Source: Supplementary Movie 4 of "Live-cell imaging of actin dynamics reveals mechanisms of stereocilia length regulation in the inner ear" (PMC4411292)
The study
The authors culture utricles (a balance organ) from C57Bl6/J mouse pups, postnatal day 2-5, shoot in EGFP-β-actin plasmid on 1 µm gold particles with a gene gun, and film actin in single sensory hair cells. Each has a bundle of actin-filled stereocilia on its apical surface.

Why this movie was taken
Every transfected cell was filmed and sorted into classes; this montage shows part of one class. Grey signal is EGFP-β-actin. Each box is a separate region, shown as a maximum intensity projection of a spinning-disc stack (138 planes, 0.4 µm apart): four rows of three boxes and one wide box below. Imaging began about 24 h after transfection, one stack per hour, for 62-92 h in general; probably one frame per hour here, but no clock or scale bar is visible. Contrast was normalized in every frame, so brightness cannot be compared over time. Boxes black in later frames have probably run out of recording.

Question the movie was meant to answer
What do the labelled cells and their stereocilia bundles look like over the recording, and do they change?

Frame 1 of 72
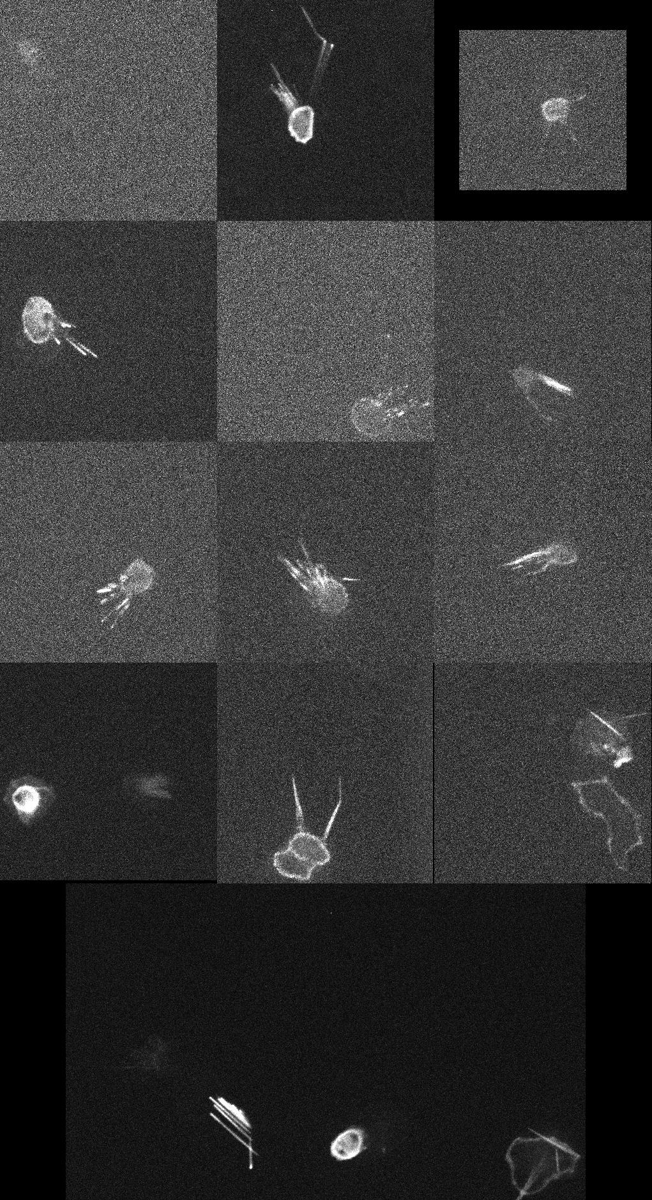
Each utricular hair cell turns head movement into electrical signals using a bundle of stereocilia, membrane-covered rods of parallel, crosslinked actin filaments with fast-growing barbed ends at the tips. The rods are graded in height and their rootlets anchor in the cuticular plate, an actin meshwork beneath the apical surface that is encircled by junctional actin. Deflecting the bundle tensions the tip links and opens transduction channels, so rod length must be held precisely, probably for life. Two ideas compete: the whole core treadmills continuously, or it is stable and exchanges actin mainly at the tip. EGFP-β-actin, made only since transfection, marks where new subunits enter, so the coming hours test where that happens and whether the rods hold their length.

About a day in, several hair cells already carry label in an apical disc or ring, probably cuticular plate and junctional belt, and in protruding stereocilia. Some rods are labelled along much of their visible length, others in short patches, which could reflect local incorporation or weak signal. Several bundles look splayed, perhaps from culture or particle damage. The large, angular outlines without an obvious bundle are probably supporting cells. One frame cannot show turnover.

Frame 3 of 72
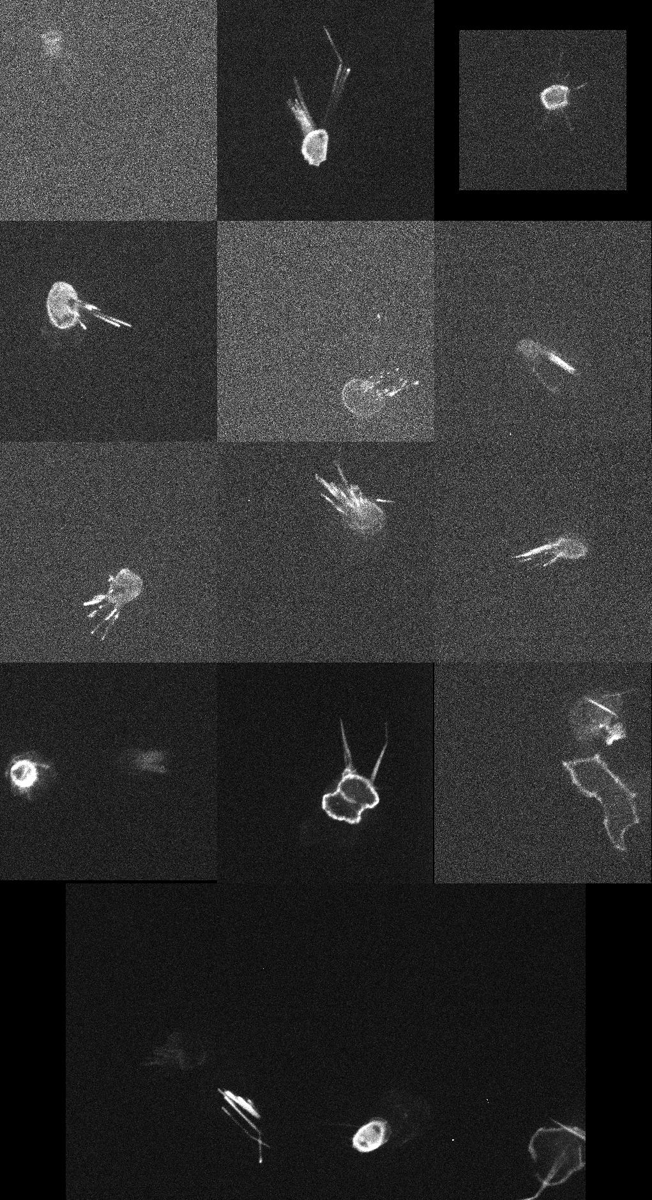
Over roughly two hours, the stereocilia keep their architecture: most bundles retain recognisably the same rods, spread and labelled patches. In the cell with the most fragmented labelling, the patches remain scattered along the rods, with no obvious rapid filling-in. This argues against wholesale core rebuilding within hours, but cannot exclude slow treadmilling, which might move label only slightly in this time. Apices and bundles shift together, so the explant or stage is probably drifting rather than the cells crawling.

In the wide region, the parallel rods change their apparent spacing and alignment. Because their arrangement is projected, tilting or bending at the tapered bases is a likelier explanation than lost actin. The apical outlines of the adjoining pair and of the cell with sparse processes stand out more clearly from their interiors, consistent with newly made EGFP-β-actin entering junctional belts, although better focus or signal-to-noise could do the same.

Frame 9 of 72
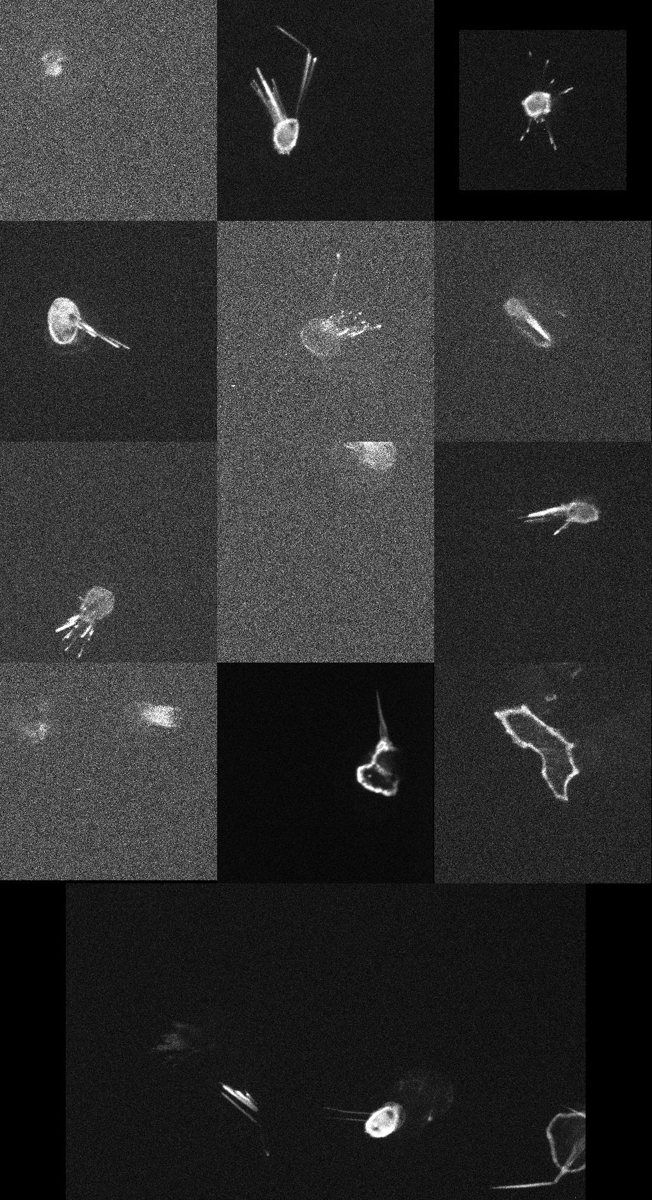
Two labelled cells lose most of their actin within hours, while the stereocilia of surviving cells largely persist. The compact ring-like cell keeps its ring for several frames, then collapses into an irregular clump and leaves only faint remnants by the next hour. The bundle beside it remains, so a general loss of signal or focus is unlikely. The hair cell next to the angular supporting cell is also reduced abruptly to a few specks, while the supporting cell keeps its junctional outline. Both probably died or were extruded, perhaps after particle damage or overexpression, although sinking below the imaged stack is possible. Such sudden, whole-cell loss is unlike regulated shortening of stereocilia.

Elsewhere, label spreads within some rods. In the splayed bundle with a sharply kinked rod, the longest rod of the main sheaf turns from faint to bright along its length within about four hours, probably as EGFP-β-actin joins it, although rods swinging into line could contribute. The small cell with radial processes now shows distinct spots, some at distal ends, consistent with tip incorporation if these are stereocilia. The most fragmented bundle keeps separate patches. The cut-off bundle and the truncated adjoining pair probably drifted out of view.

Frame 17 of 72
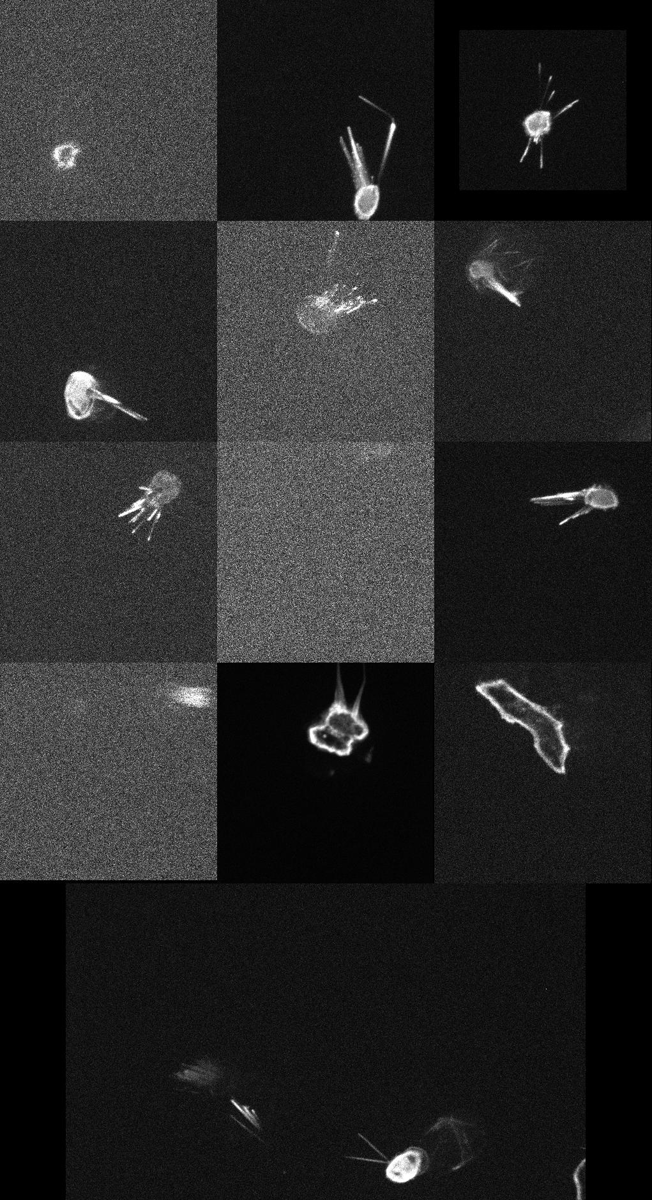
Surviving hair cells keep their stereocilia through roughly eight more hours, while EGFP-β-actin spreads along several of them. In the radial-process cell, the labelled segments near the tips of two rods roughly double in length. One of these tips stays at the same distance from the apex, so the label is moving down an existing rod rather than marking growth, and rods pointing in different directions change together, which tilt alone would not easily produce. In cochlear hair cells, new actin enters first at the tip and then along the outside of a stable core, without treadmilling (PMC12215623). The most fragmented bundle behaves differently, keeping separate patches and a distal spot on its distant process.

The splayed bundle preserves its sharp kink, either a bent rod or two rods touching, while two outer rods draw together until they look like one. A cell first seen as a faint smudge, the late-labelling cell, resolves into a small ring. In the wide region, the bright cell's two processes gradually spread apart, more likely pivoting than growing.

The angular supporting cell narrows by about a tenth and straightens while the hair-cell remnants beside it disappear. In other work, supporting cells extend into gaps left by lost hair cells (PMC13237412), but closure is not visible here. The adjoining pair's return with both apices and tapered projections confirms drift rather than loss.

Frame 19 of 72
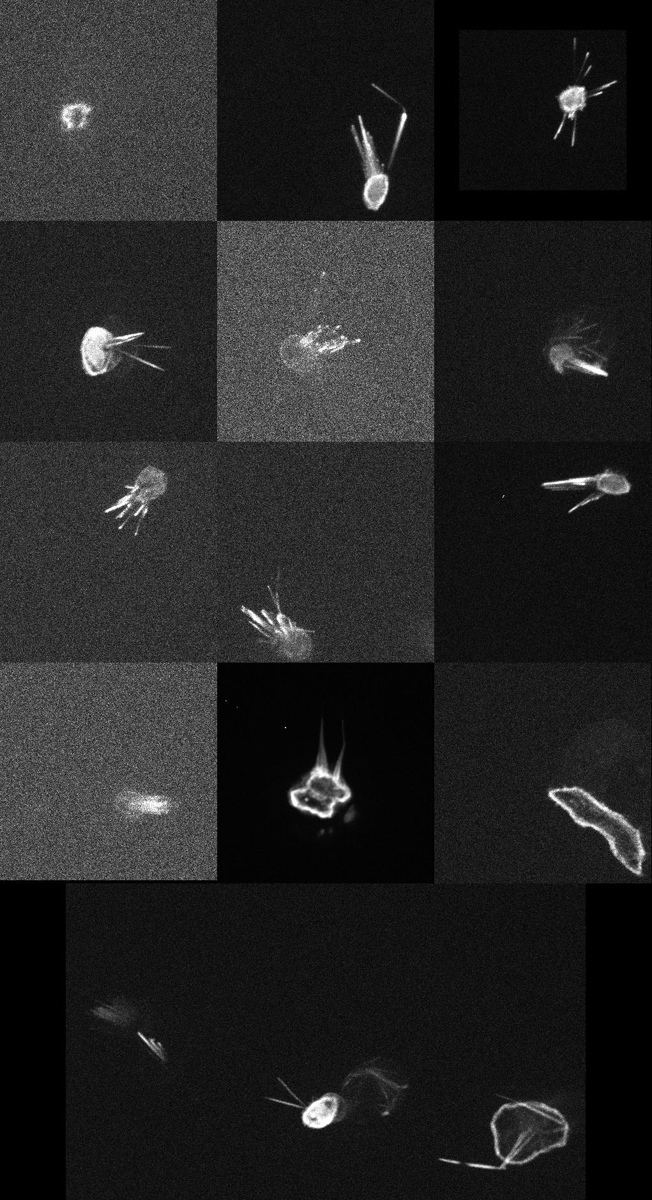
The surviving hair cells keep their stereocilia while most imaging fields are recentred. Labelled cells in most regions jump within one interval, but in different directions, and three barely move, so the fields were probably repositioned separately; neither migration nor a disturbance of the whole explant is needed. The cut-off hair cell returns with a disc-like apex and several labelled rods of different lengths, so it had drifted out of view, not died.

The hair cell with a narrow sheaf of rods now shows several separate ones, some looking shorter. Because this coincides with the jump, the rods have probably splayed or tilted at their bases; new growth or controlled shortening is less likely. The fragmented bundle still keeps separate patches, although its distant spot is fainter.

In the wide region, a large junctional outline, previously only an edge, comes fully into view with converging filaments and a long, bent process. This could be one hair cell's apex and damaged bundle, or a bundle overlying a supporting cell.

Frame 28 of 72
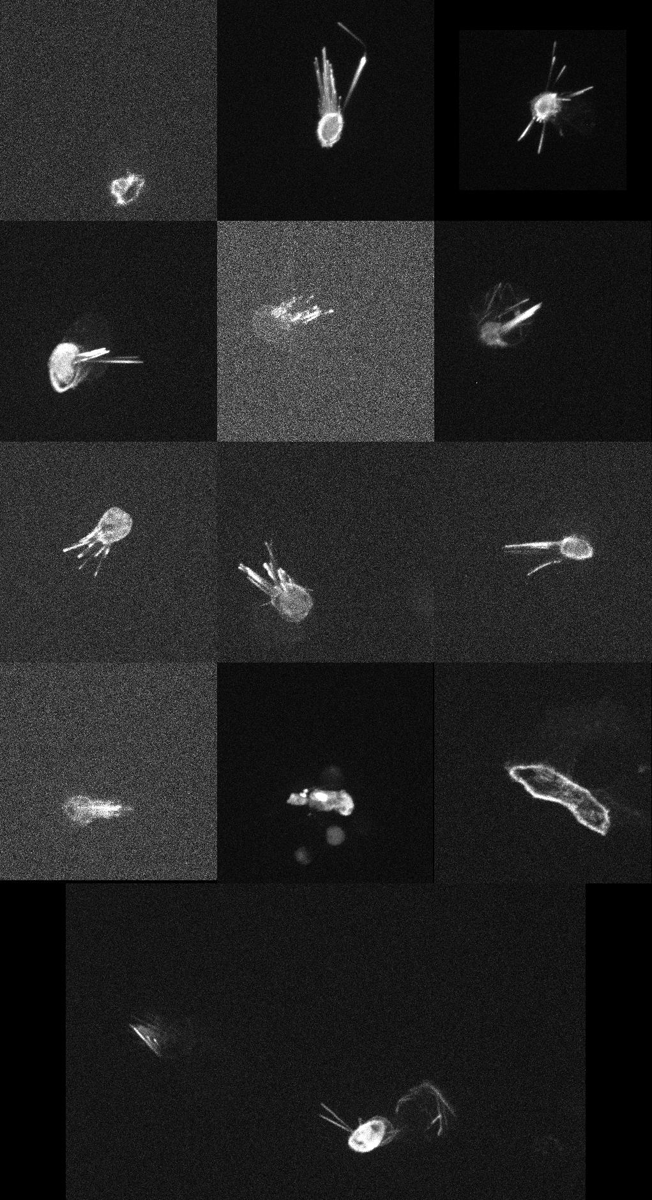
Two more labelled apices collapse in the same one-hour interval, while most stereocilia bundles persist. The adjoining pair keeps its junctional belts and tapered projections until just before the change, then contracts into a dense clump surrounded by rounded bodies. In the wide region, the large outline shrinks to a small ring with blebs while its long process is still attached, and breaks up an hour later; only a trace is left soon after, though drift may have cropped some debris. Blebbing and constricting actin suggest cell death with extrusion, probably actomyosin-driven. The coincidence could mean a shared stress, but the movie identifies none.

The radial-process cell loses most of its apical signal for two to three hours and regains it while its rods stay visible. Its apex probably dipped below the imaged stack, as recovery this complete argues against disassembly.

In other survivors, two splayed rods swing together until nearly parallel, and another cell's thick bundle turns steadily to a new direction. Both fit pivoting or cell rotation rather than actin turnover. In the fragmented bundle some patches run together while others stay separate, through slow addition of label or tilt. Its distant process briefly appears as a faint line before losing visibility, so its fate is uncertain.

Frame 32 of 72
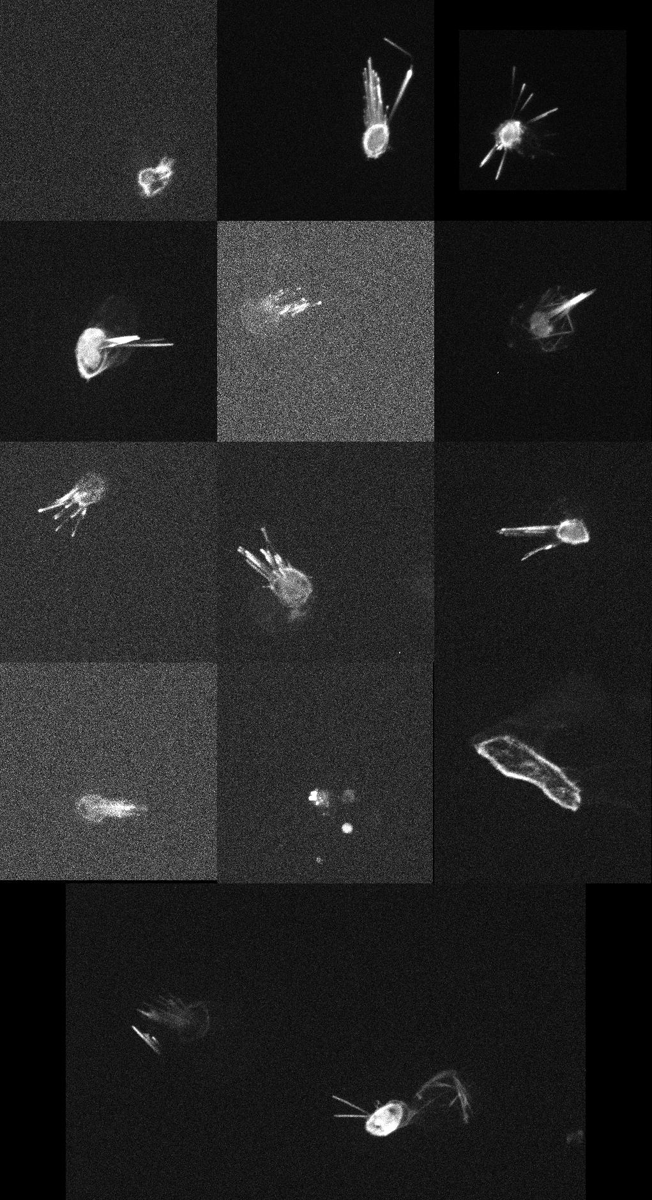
The adjoining pair finishes breaking down: its dense actin clump disperses within about an hour, leaving a few specks and separate rounded bodies, some of which then fade or leave view. This strengthens the case for death with fragmentation, though extrusion itself is not visible.

Surviving hair cells meanwhile keep their stereocilia. The kinked rod remains bent beside its sheaf, and the fragmented bundle still has patches; weaker spots near its base are too close to noise to count as lost actin. The cell with the thick bundle shifts abruptly between two frames, and its faint surrounding filaments spread around the apex while the bundle persists, suggesting displacement and splaying rather than disassembly. In the late-labelling cell, a short bundle starts to project from the edge of the ring. It could be newly grown, newly labelled or tilting into view.

In the wide region, the haze beside the few parallel rods resolves into a hair cell with graded stereocilia on a faint apical ring. The parallel rods, which overlay it, now lie apart from it and have no visible apex, so they are probably not part of this cell. Drift or tilting into the imaged volume is likelier than a new bundle assembling within four hours.

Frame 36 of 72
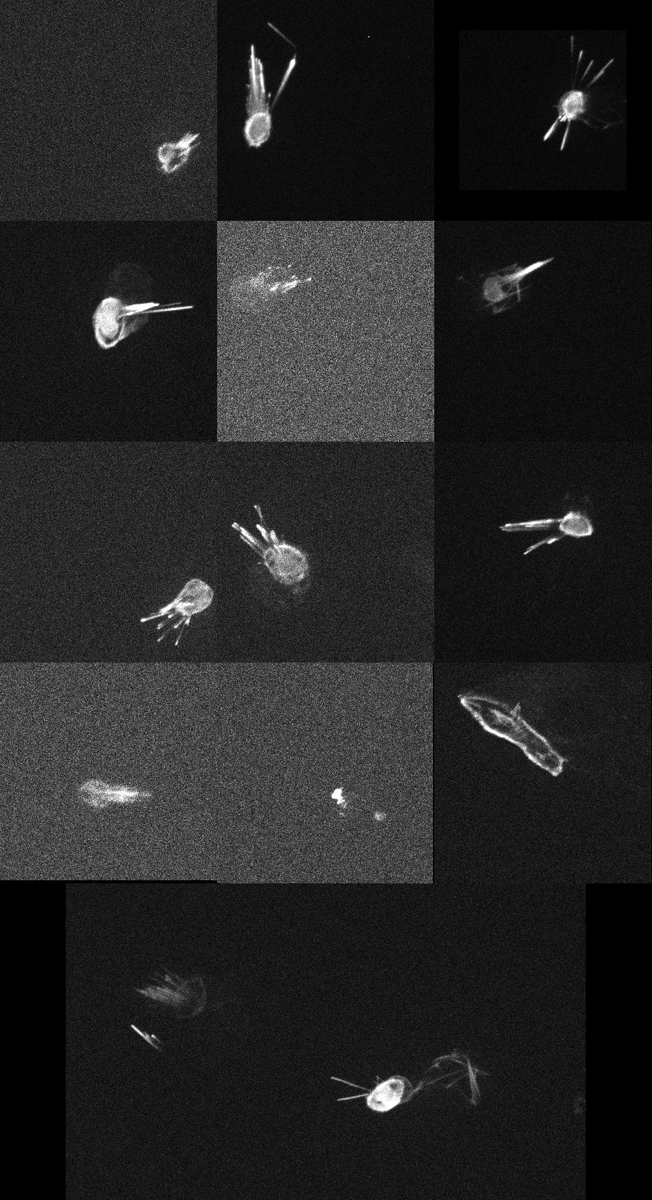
The surviving hair cells keep their stereocilia over roughly four more hours, even as cells are displaced. The cell with the kinked rod and a splayed-bundle cell each jump far between the same two frames, with the kink and labelled rods intact, while several other cells barely shift. Repositioning of individual imaging fields explains this better than migration. The fragmented bundle still carries patches out to its distal spot, again arguing against rapid treadmilling.

In the radial-process cell, one outlying rod swings toward a neighbouring group without shortening. Pivoting at its base, or tilting of the apex, is the likely cause. The late-labelling cell's bundle now projects clearly from one side of its ring, whether through growth, added label or tilt.

The angular supporting cell changes more: its outline narrows by about a tenth, inner strands become clearer and a small spike appears at one edge. Its junctional actin is probably remodelling, although tilt could narrow the projection. The dead pair leaves only a compact actin clump and variable rounded debris. In the wide region, the parallel rods stay put while the newly resolved hair cell moves away from them, so the two are not attached.

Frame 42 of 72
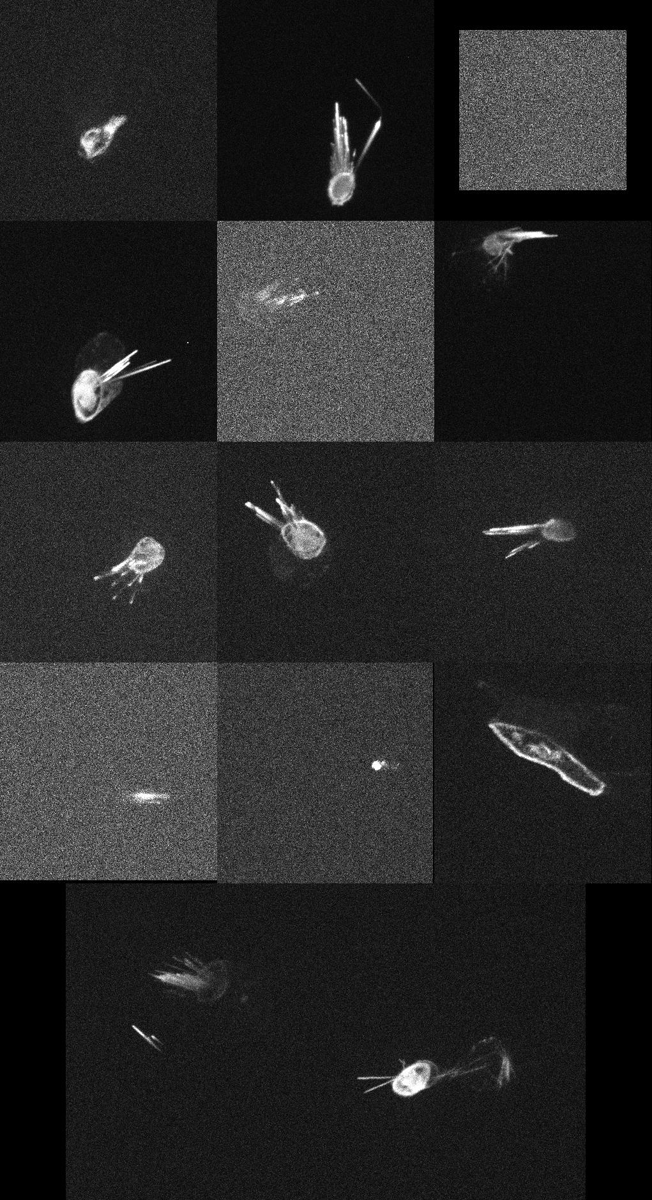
Two hair cells drop largely out of view, in a way that fits their leaving the imaged volume better than dying. The radial-process cell loses one rod, then its apex and other rods, over about three hours, until a single distal rod segment remains and then vanishes. The tapered bundle loses its apical disc first, while its stereocilia remain as a shortening streak. Neither forms the clump or blebs seen in the earlier collapses, so the apices probably sink and tilt below the stack, cropping the rods. Disassembly remains possible. In another cell, with two diverging groups of rods, the apex dims abruptly at the end while the rods remain, perhaps the same process starting.

In the narrow-sheaf cell, the sheaf and long rod, nearly parallel before, swing round and spread apart, mainly in one step, without obvious shortening. Pivoting or apical tilt is likelier than actin turnover. The fragmented bundle still keeps its patches and distal spot, again supporting slow core exchange. The late-labelling cell's bundle becomes a single brighter spike.

The supporting cell's edge spike disappears, so it was transient or tilted out of view, while its junctional belt persists and narrows a little further.

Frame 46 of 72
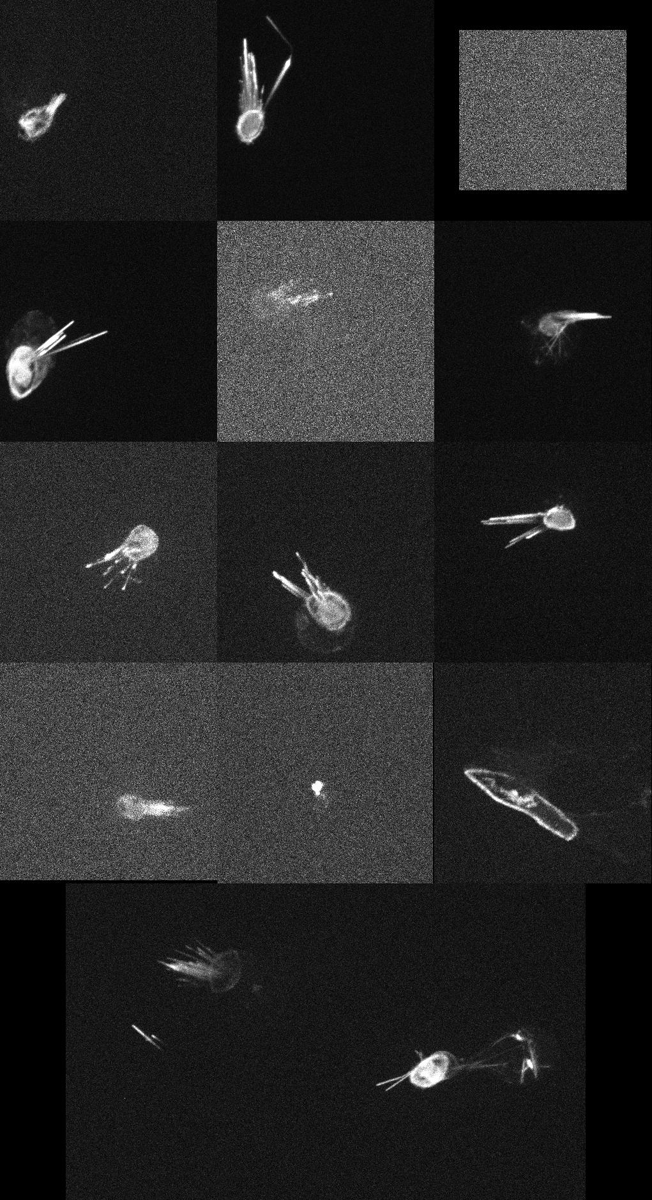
The tapered-bundle cell proves to be alive, or at least intact: for three more hours only a streak of its stereocilia remains, then apical disc and rods return together within an hour. A bundle and cuticular plate could hardly rebuild that fast, so the cell had sunk below the imaged stack. The apex of the cell with two diverging rod groups also brightens again within an hour, so its dimming was not the start of disassembly.

Other survivors keep their architecture through repositioning jumps. The kinked rod stays bent, and the fragmented bundle keeps patches and its distal spot, extending the evidence for slow core exchange.

In the wide region, the bright cell's two processes swing round without clear shortening, while actin at the far end of its long filaments gathers from diffuse streaks into compact foci. These filaments run from the apex through a faint rounded outline that has adjoined it since early on, so the foci probably lie inside this cell's own tipped body rather than in a neighbour. Actin condensing there may mark stress or damage, although tilt could contribute. The supporting cell keeps its belt while its inner strands gather into a denser central cluster, probably remodelling.

